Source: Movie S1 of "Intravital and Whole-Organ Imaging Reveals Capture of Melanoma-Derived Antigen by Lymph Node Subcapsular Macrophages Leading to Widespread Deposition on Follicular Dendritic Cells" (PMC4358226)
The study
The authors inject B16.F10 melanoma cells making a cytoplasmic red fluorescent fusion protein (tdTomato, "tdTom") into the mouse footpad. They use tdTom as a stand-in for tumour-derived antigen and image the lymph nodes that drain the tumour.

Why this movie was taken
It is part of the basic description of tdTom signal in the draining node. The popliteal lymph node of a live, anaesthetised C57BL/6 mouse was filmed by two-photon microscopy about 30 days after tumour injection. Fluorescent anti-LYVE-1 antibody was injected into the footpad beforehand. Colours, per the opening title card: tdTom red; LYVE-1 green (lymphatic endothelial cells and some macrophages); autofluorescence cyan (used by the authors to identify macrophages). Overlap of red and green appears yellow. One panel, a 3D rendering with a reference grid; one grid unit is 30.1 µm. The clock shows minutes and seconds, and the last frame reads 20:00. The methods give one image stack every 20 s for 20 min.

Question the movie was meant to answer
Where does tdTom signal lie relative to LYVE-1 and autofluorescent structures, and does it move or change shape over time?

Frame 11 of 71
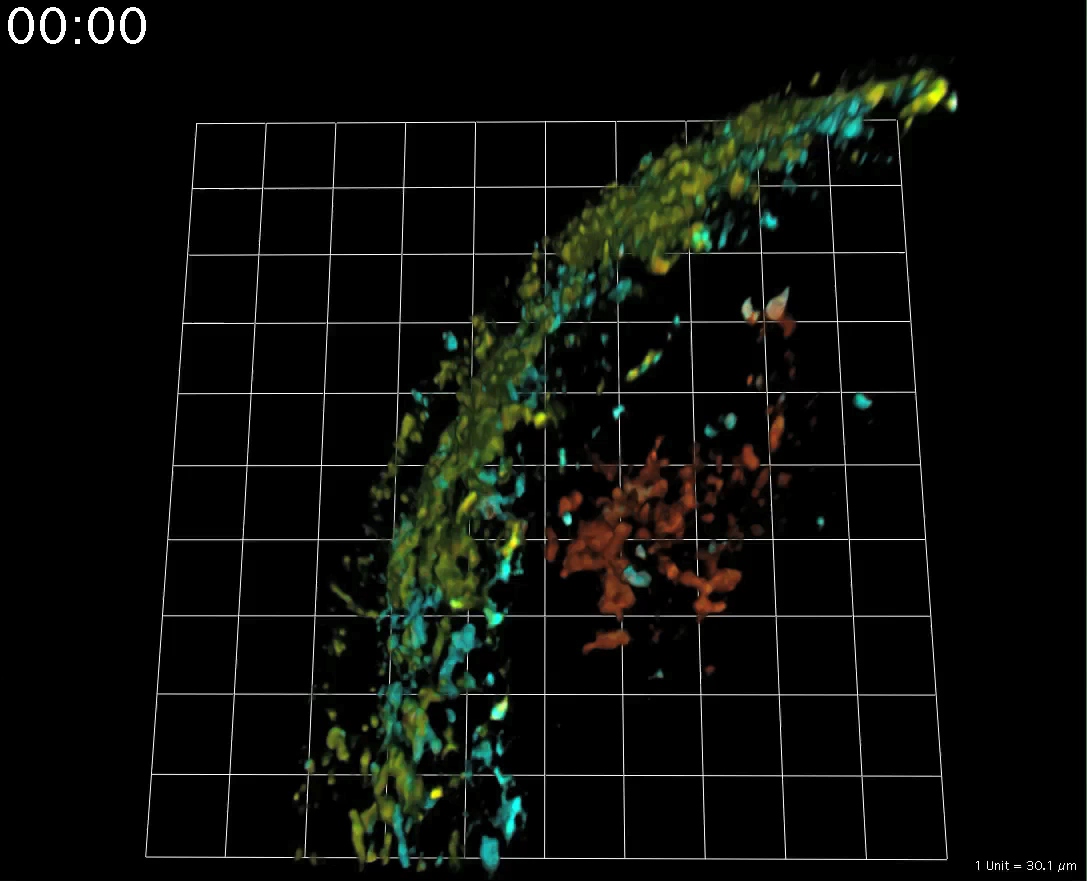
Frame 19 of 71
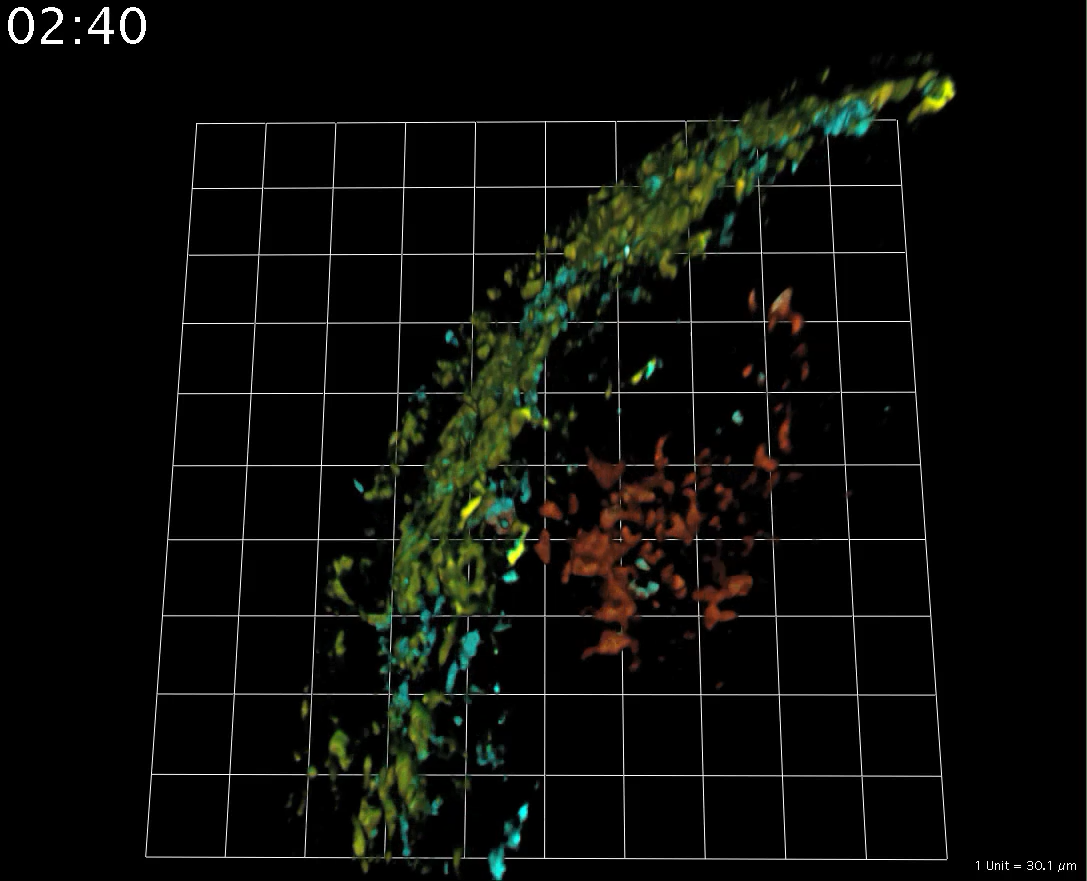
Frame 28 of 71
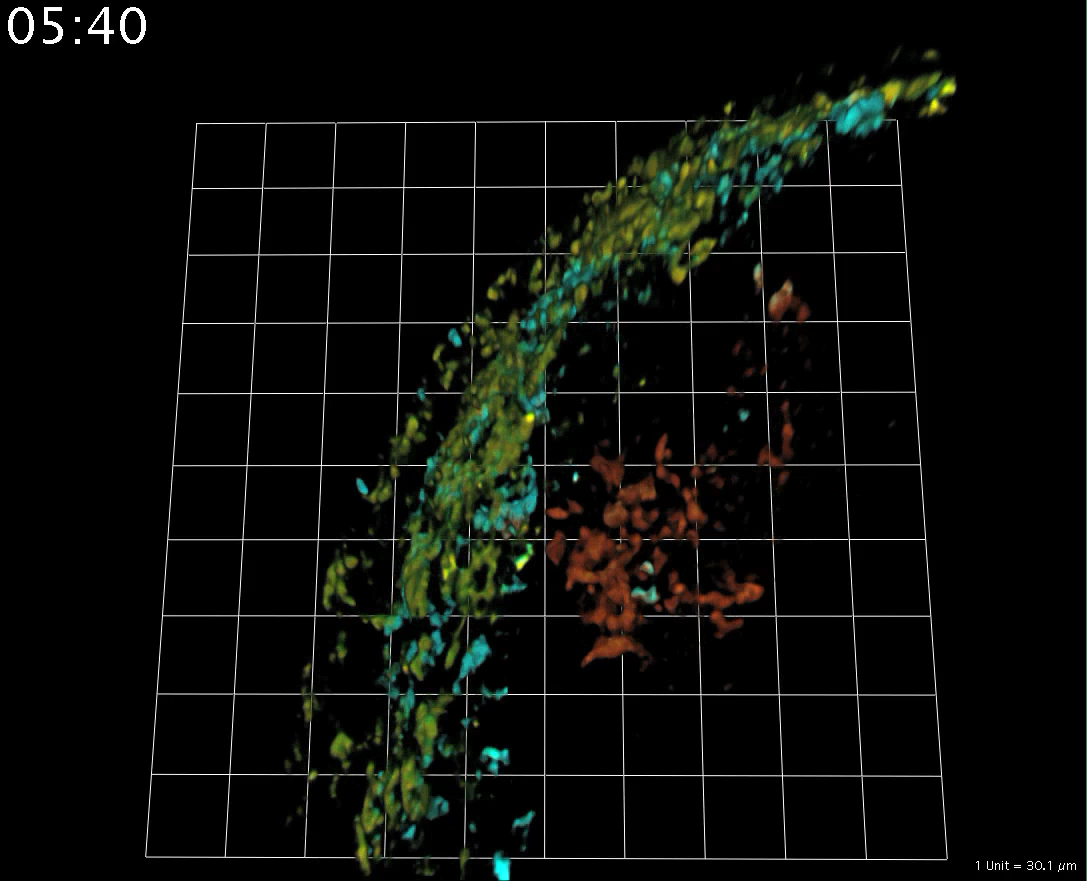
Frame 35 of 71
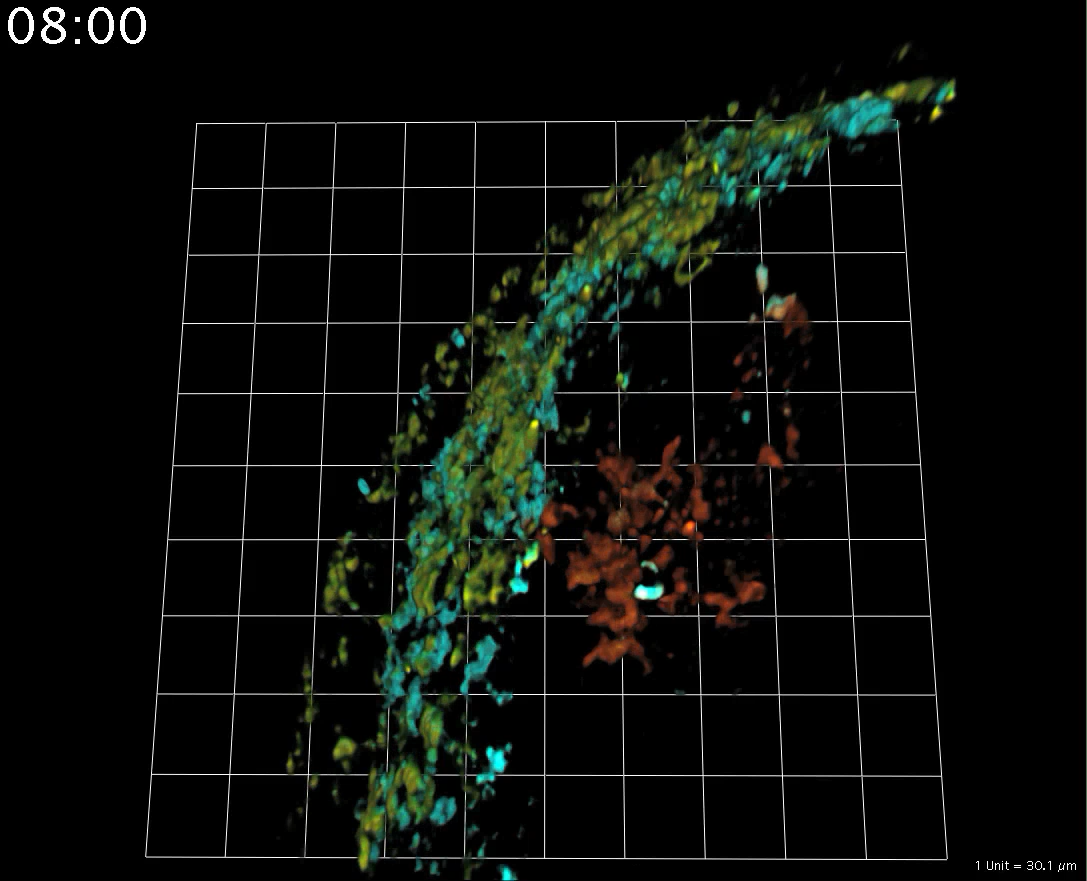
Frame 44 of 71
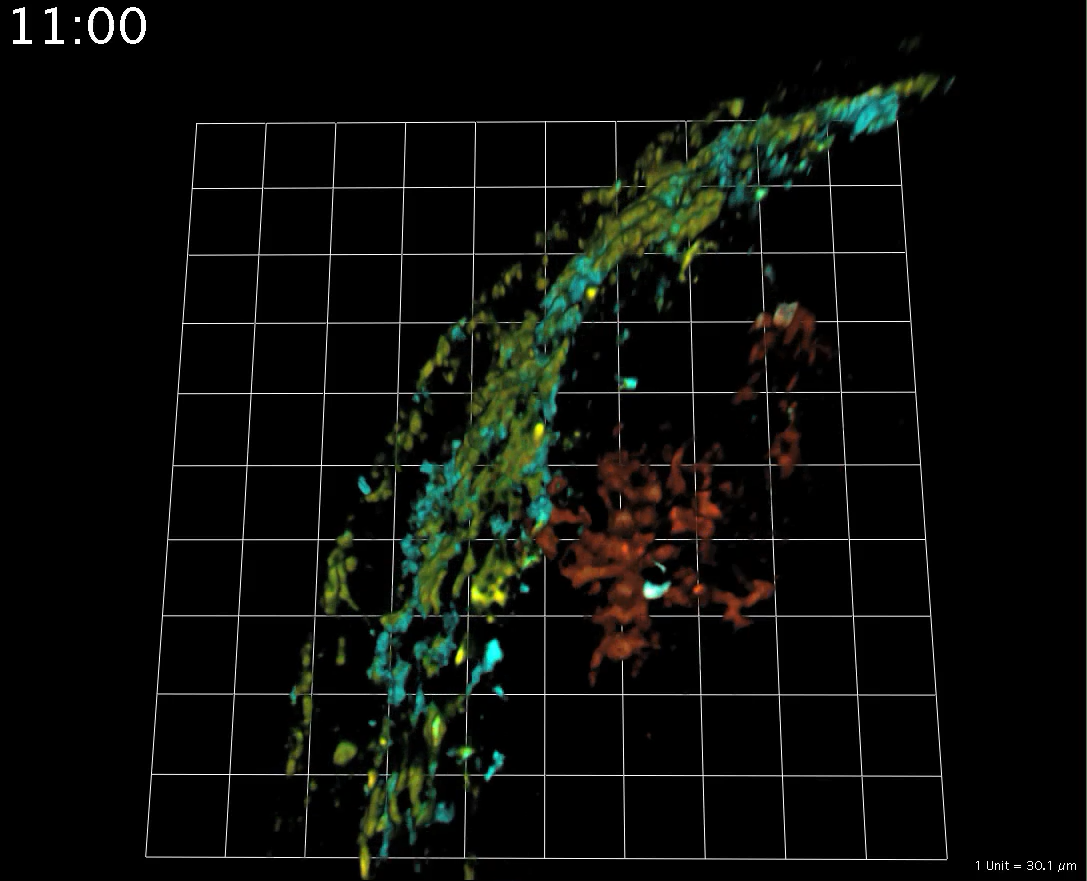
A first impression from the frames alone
Tumour-derived tdTom is held in an anchored, branched, LYVE-1-poor network beneath the rim, resembling a follicular dendritic cell network. Seen: the clearest tdTom deposit lies inside the node. It is reticular with small dark gaps, has little LYVE-1 and few autofluorescent bodies, and stays in place for 20 min apart from drift shared with the rim. Known: follicles lie under the subcapsular sinus, and follicular dendritic cells retain native antigen on a sessile mesh for B cells. Inference: soluble or particulate tumour antigen has been deposited on follicular stroma, so a cytoplasmic tumour protein reaches the B-cell compartment intact enough to fluoresce. Sessile dendritic cells or dim macrophages remain possible.

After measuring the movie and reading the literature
Tumour protein held on a lymph-node antigen-trapping mesh
A fluorescent protein made by a foot tumour collects in a branching patch that stays in place just beneath the surface of the draining lymph node, and the paper itself shows that deposits of this kind overlap follicular dendritic cells, which store antigen for B cells.

The first reader saw a branched red patch beneath the LYVE-1 rim, in place for 20 minutes, and inferred tumour antigen held on a follicular dendritic cell (FDC) network. Both parts hold up, and both are already in the source paper. One limit comes first: Movie S1 carries no FDC marker, so the identity of this single patch is inferred from other samples.

The patch is present in 61 of 61 image frames. It is roughly 55-98 µm across, with red filling 40-48% of its outline: a mesh with gaps. LYVE-1-like pixels are at most 1.3% and autofluorescent pixels at most 1.5%. Fig 2A, apparently the same field, shows it in red with almost nothing in green or cyan, so bleed-through does not create it. In the rim all three channels look alike, so the yellow rim is weak evidence of captured antigen.

"Anchored" needs care. Patch and rim drift together by about 15 µm, and after small shifts the patch keeps its pattern as well as the rim: 0.92 and 0.93 at 20 s, 0.53 and 0.51 at 10 min. The same kind of measure detects motion: B cells in Movie S3 lose all correlation by 10 min while tdTom stays at 0.60. Against a frozen mesh, first-to-last correlation is only 0.39, whole-patch overlap falls to 0.30, and Movie S2 decays to 0.42. The patch does not travel, but its detail changes, through focus drift, process movement or both. Bright spots also grow late in the movie; their cause is untested.

Deposits within the node recur in 4 of 5 other movies; S6, stated to be day 9, shows small particles at sinus macrophages.

The paper supplies the identity. tdTom overlaps CD35 in follicles. In two nodes 19 of 21 and 21 of 25 follicles are positive, and a non-draining node shows little or none. Signal is undetected in 7 JHT mice, which lack B cells and FDCs, and in 5 MD4 mice, and falls in 3 clodronate-treated mice. These experiments do not separate FDC retention from B-cell transport or antibody. No CD11c stain was found, so dendritic cells and dim macrophages remain minor rivals.

The text cites Movie S1 for this very signal, proposes FDCs and tests it. A later paper finds tumour GFP with FDCs in draining nodes. Nothing new remains: this is the paper's main result, correctly read.

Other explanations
1. Macrophages loaded with tdTom (about 6%). For: tdTom lies beside or inside some CX3CR1+ or autofluorescent cells (S2, S3, S6), and a few cyan bodies sit in the patch. Against: cyan is at most 1.5% of the hull; many red structures in S3/S4 are GFP-negative. Dim, GFP-negative macrophages are not excluded by this movie.
2. Sessile dendritic cells (about 3%). For: shape; no CD11c stain found to exclude them. Against: CD35 overlap and follicular position in Fig 2C.
3. Melanoma cells (about 1%). For: authors cannot exclude occasional ones. Against: branched mesh without displacement, CD35 overlap, loss in JHT nodes, no tumour cells recovered (data not shown).
4. Bleed-through. Against for the patch: Fig 2A split channels show it in red and almost not in green or cyan. Not excluded for the rim, where the channels look alike.
5. Apparent stillness from a method blind to motion: rejected, since B cells in S3 lose all correlation.

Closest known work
Nearest: PMC4358226 (source, opened): apparently the same patch, same conclusion; nothing is left as new.
PMC8995528 (opened, matched passages): GFP from E0771 and B16F10 tumours accumulates in germinal centres and on FDCs of draining nodes, citing the source. Differs: stress on conduits and a disrupted sinus macrophage layer; no intravital imaging in the passages read.
PMC6901335 (opened, matched passages): HIV-like particles pass from sinus macrophages to FDC networks by intravital two-photon imaging. Differs: viral particles, hours rather than weeks, and an FDC network that shifts towards macrophages.

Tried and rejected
Whole-patch phase correlation and Jaccard overlap (J 0.30 at the end): low, but global shifts mix regions that move unequally; local matching with the rim as reference gave equal stability. Bleed-through: rejected for the patch. Late hot spots as fresh deposition: not adopted. Yellow rim as captured tdTom: not used as evidence, since the three channels look alike there. Movie S2 as proof of a frozen mesh: rejected, since its correlation also decays to 0.42.

